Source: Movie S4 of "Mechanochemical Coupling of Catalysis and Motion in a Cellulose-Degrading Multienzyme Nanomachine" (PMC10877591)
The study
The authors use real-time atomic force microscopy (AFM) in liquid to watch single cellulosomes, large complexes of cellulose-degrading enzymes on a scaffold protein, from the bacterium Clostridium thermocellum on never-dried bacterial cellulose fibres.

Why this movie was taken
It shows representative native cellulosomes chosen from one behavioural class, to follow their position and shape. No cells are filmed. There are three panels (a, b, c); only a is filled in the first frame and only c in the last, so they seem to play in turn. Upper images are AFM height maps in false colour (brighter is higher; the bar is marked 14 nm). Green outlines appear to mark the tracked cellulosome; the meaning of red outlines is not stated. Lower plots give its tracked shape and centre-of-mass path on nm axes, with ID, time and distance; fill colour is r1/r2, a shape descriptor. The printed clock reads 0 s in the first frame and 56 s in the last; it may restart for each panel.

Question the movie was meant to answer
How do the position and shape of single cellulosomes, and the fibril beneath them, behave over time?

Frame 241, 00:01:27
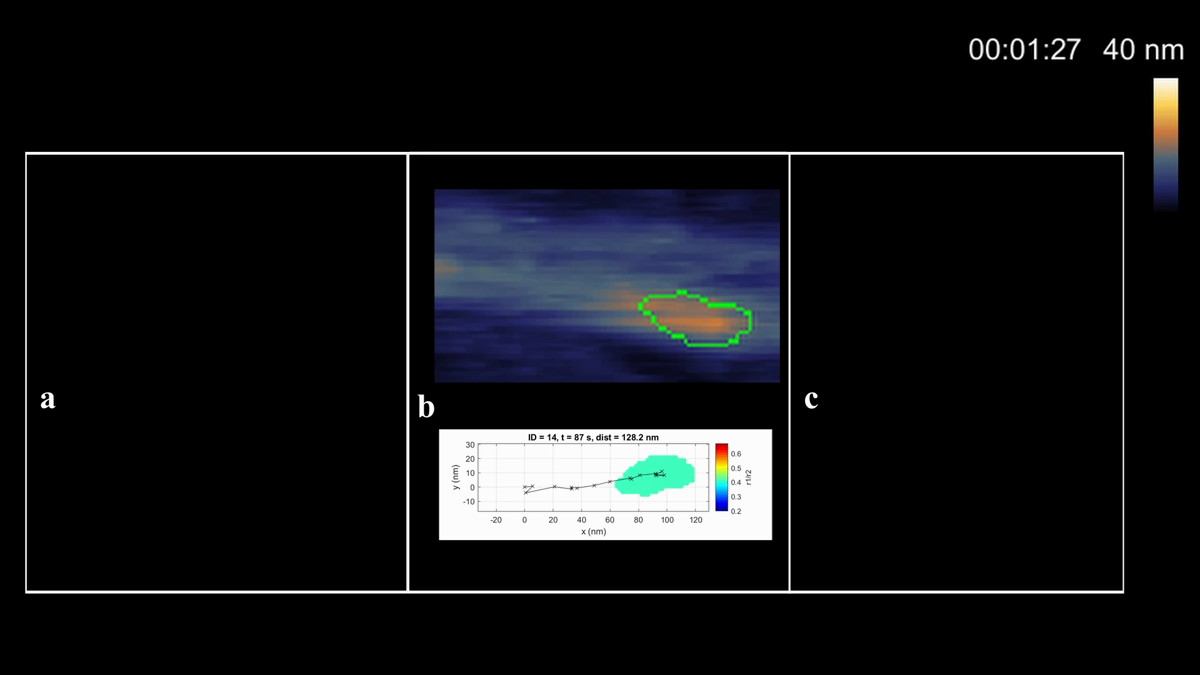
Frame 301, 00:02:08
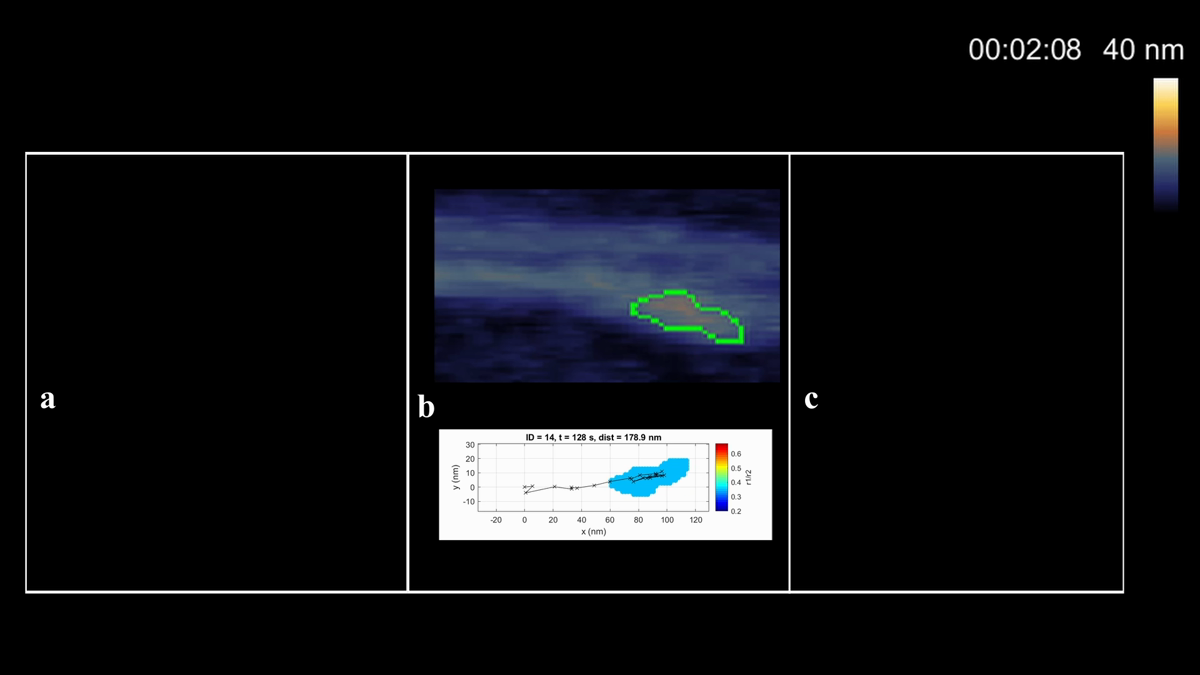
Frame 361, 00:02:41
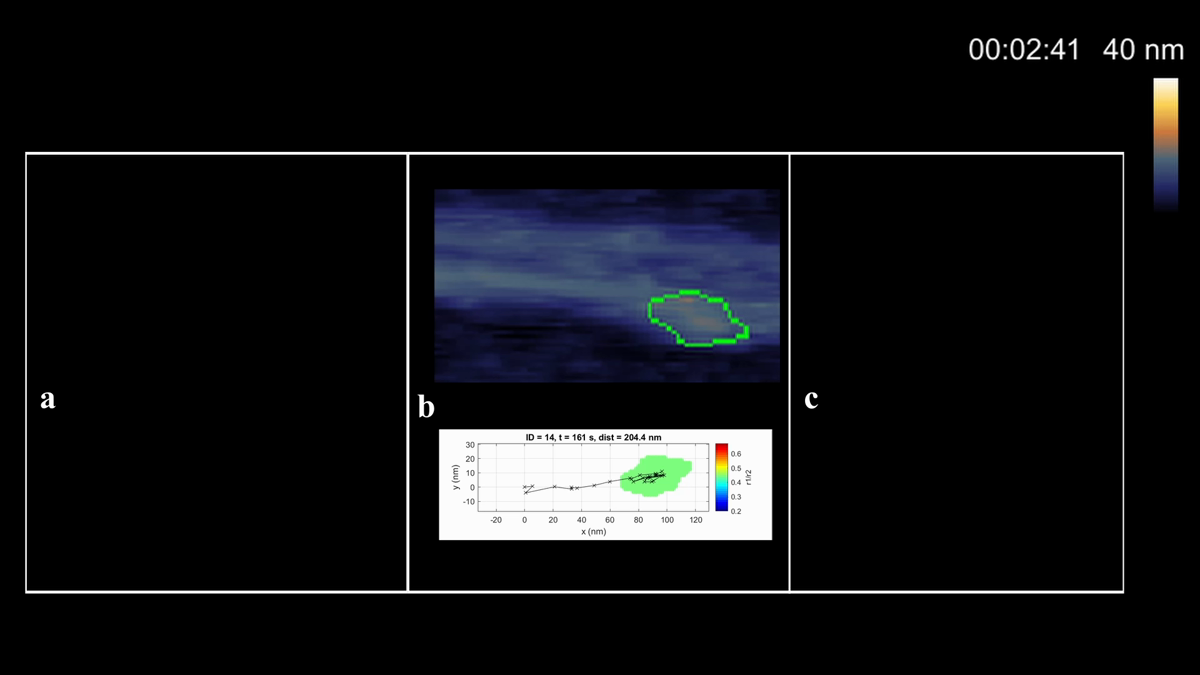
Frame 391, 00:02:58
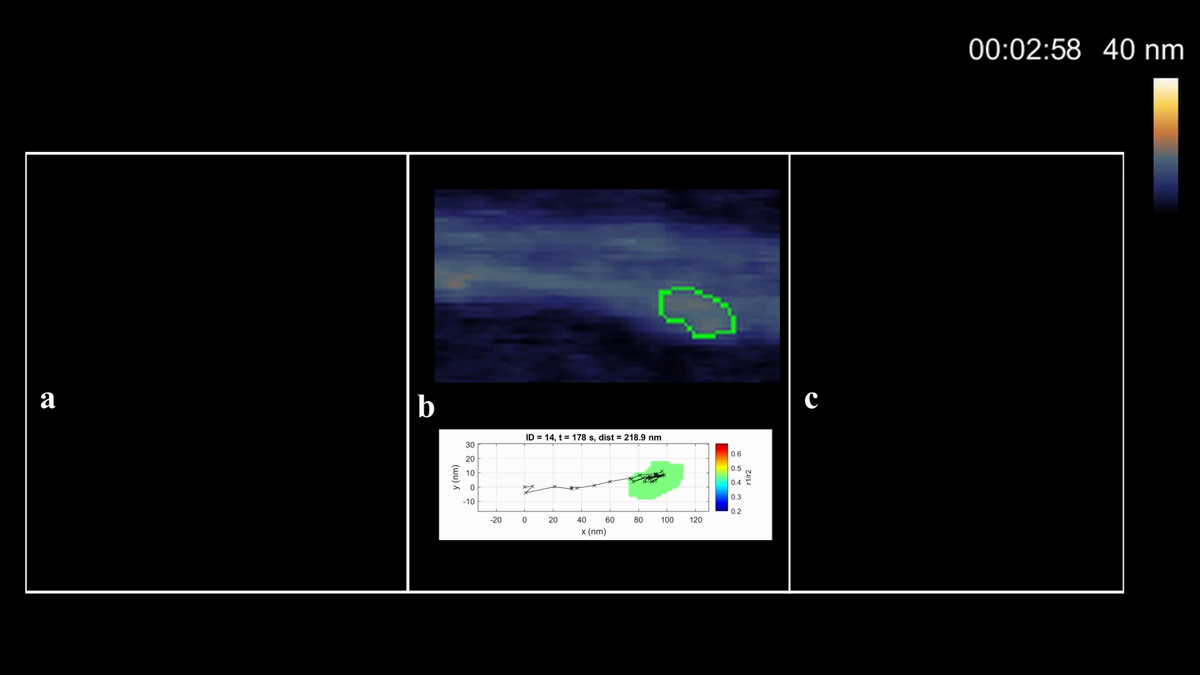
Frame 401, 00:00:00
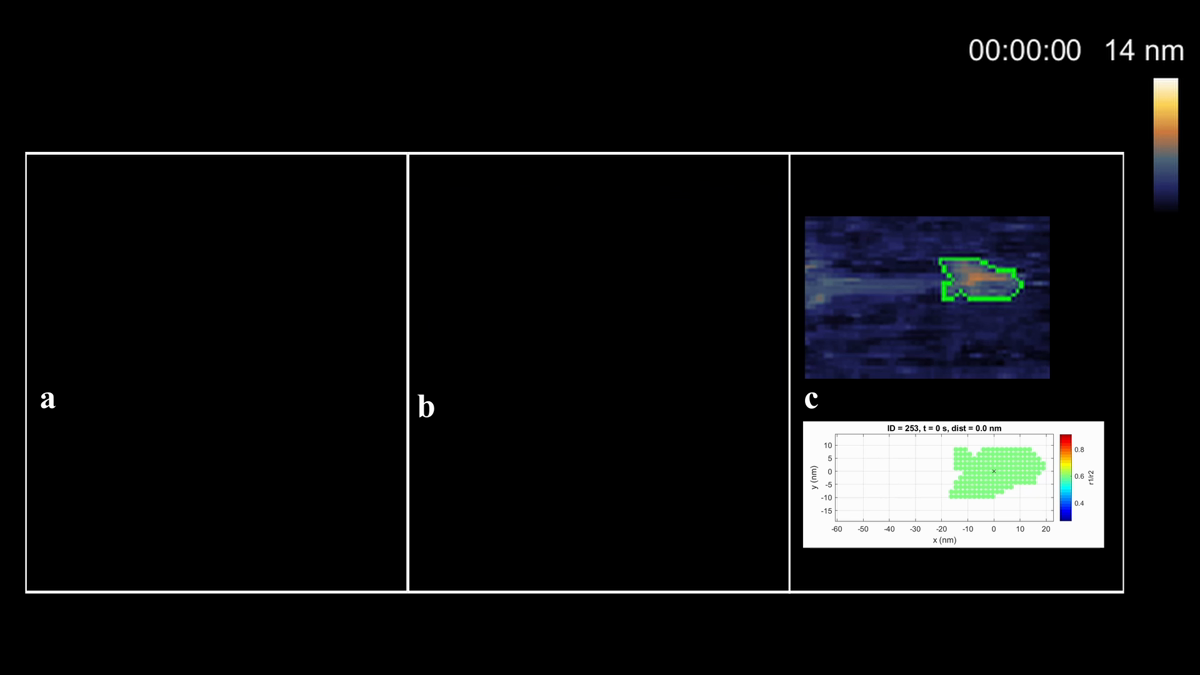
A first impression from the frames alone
An edge strip disappears long after the complex passed, and the boundary of the loss ends at the stalled complex. Seen: the complex crosses this stretch mainly by 49 s, yet the margin steps inward mostly after 99 s, finally by about 8 nm, while the main ridge persists. At 170-178 s the low cut-back margin stops at the rear of the complex, and fibre ahead still extends to the old margin, so the complex lies obliquely across the corner. Inference: much of the lost strip was no longer under the tracked outline when it went. Earlier cuts could have left a strand that detached later, or the stalled complex may hold or shorten the remaining end. This delay separates cutting from removal and could explain why little loss is seen directly beneath moving complexes. Rotation of the whole fibre, a change of tip shape, tip stripping or an unseen enzyme could mimic it.

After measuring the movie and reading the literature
Fibre edge recedes behind one stalled cellulosome
In one filmed case, the edge of a cellulose fibre behind a stalled cellulose-digesting complex ended up several nanometres further in, but whether the loss really came after the complex had left cannot be decided from this film.

The decisive tests come first because they limit the claim. There is one complex on one fibre (1 of 1 track), with no second case in the three other movies opened. The control for late loss went against the idea: after 99 s or so, the margin ahead of the complex retreated by about 4 nm, nearly as much as the 5 nm behind it. The film also omits the scans between 99 and 116 s.

What remains is a geometry. A native cellulosome slides along the lower margin of a thick cellulose fibre and stalls about 100 nm further on. By the end the margin behind it lies further in: 9.5, 6.5 and 3.7 nm at x 69, 77 and 85 nm against scans taken before the complex arrived, falling to 0.6 nm at x 109, close to the complex's rear. The margin ahead also ends 1-5 nm in. The internal ridge and the opposite margin beside the loss stay put, so rotation or drift of the whole fibre is rejected.

The timing is mixed. At x 20-39 nm all loss came before 99 s, at 39-59 about half, and only further on did most come later. The late part is a gradual fall, not one step. It is not even one-way: at x 59-78 the margin was already near its later position at 62 s, then came out by up to 7 nm at 87 s. Where no enzyme was outlined, the margin jumped out by about 5 nm at 132-137 s, which sets the noise of a single scan.

Nor was the strip clearly free of enzyme. From 83 to 99 s the outline's rear moved back from 105 to 83 nm, and at 87 s raised material lay over the strip outside the hand-drawn outline. The 116 s outline is red, which the authors define as unassigned. The same complex reaching back, a second complex, or the tip moving loosened cellulose, as the authors reported in 2021, could each have acted. None was tested.

I favour ordinary removal of an outer microfibril with a late-cleared remnant (about 45%). Delayed detachment without enzyme is about 12%. That the stalled complex holds the strip's end cannot be tested.

The paper shows this track to 116 s in Fig. 3C and says such complexes remove the microfibril they travel on. Nearest opened papers are PMC8576811 and PMC9442579. Only the lag would be new, and it is not established.

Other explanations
1. Delayed detachment of a pre-cut strand with no enzyme on it. FOR: x 45-78 was last under the outline at 29-37 s and lost about 3-5 nm late. AGAINST: backward spread at 87-95 s, similar late retreat ahead, gradual and non-monotonic fall. About 12%.
2. Second, merged or unassigned enzyme. FOR: brighter object at 87 s, elongated at 91-99 s, red outline at 116 s. AGAINST: no two clearly separate objects. About 15%.
3. Tip or image processing (tip stripping loosened cellulose, one-sided tip change, baseline/scaling). FOR: margin ahead also retreats late; background 2.5-4 nm in most scans at 29-99 s, mostly 1.6-2.2 nm later; the authors' 2021 paper says the tip can move loosened fibre pieces. AGAINST: opposite margin beside the loss unchanged and net loss larger behind. About 20% as main cause.
4. Rotation or drift: ridge and upper half nearly fixed, though the upper margin at the far right moved in 2-4 nm. Under 5%.
5. Stalled complex holding or shortening the strip end: fits the boundary, but the complex hides its footprint; untestable. Under 5%.

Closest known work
PMC10877591 (source, opened): same track, same microfibril loss. Left as new: only the lag between passage and margin loss, in 1 track, and that lag is not established.
PMC8576811 (opened, targeted passages), nearest other paper: cellulosomes stay at a site for 2 min or more, fibre volume falls in steps, loosened pieces can be moved by the tip; dispersed cellulases ablate outer fibrils directionally. Differs: no single-molecule tracking; the passages returned describe no loss behind a passed complex.
PMC9442579 (opened, targeted passages): enzyme clusters shorten and thin fibrils along a preferred direction in discontinuous steps. Differs: free enzymes; no lag in the passages returned.
PMC4828794 (not opened, search opening only): CBH I peels microfibrils.

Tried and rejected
Rotation or drift of the whole fibre: rejected. Global tip broadening (upper margin and edge widths): not supported, one-sided effect not excluded. Clean single step at 99-116 s: rejected. Late retreat specific to the stretch behind: NOT supported. Half-maximum edges failed at the upper margin, so fixed-height contours were used. S2c as a longer view of this event: rejected. Red outline mask at 116 s incomplete, area not used. Scripts in checks failed; a check missed the clock.

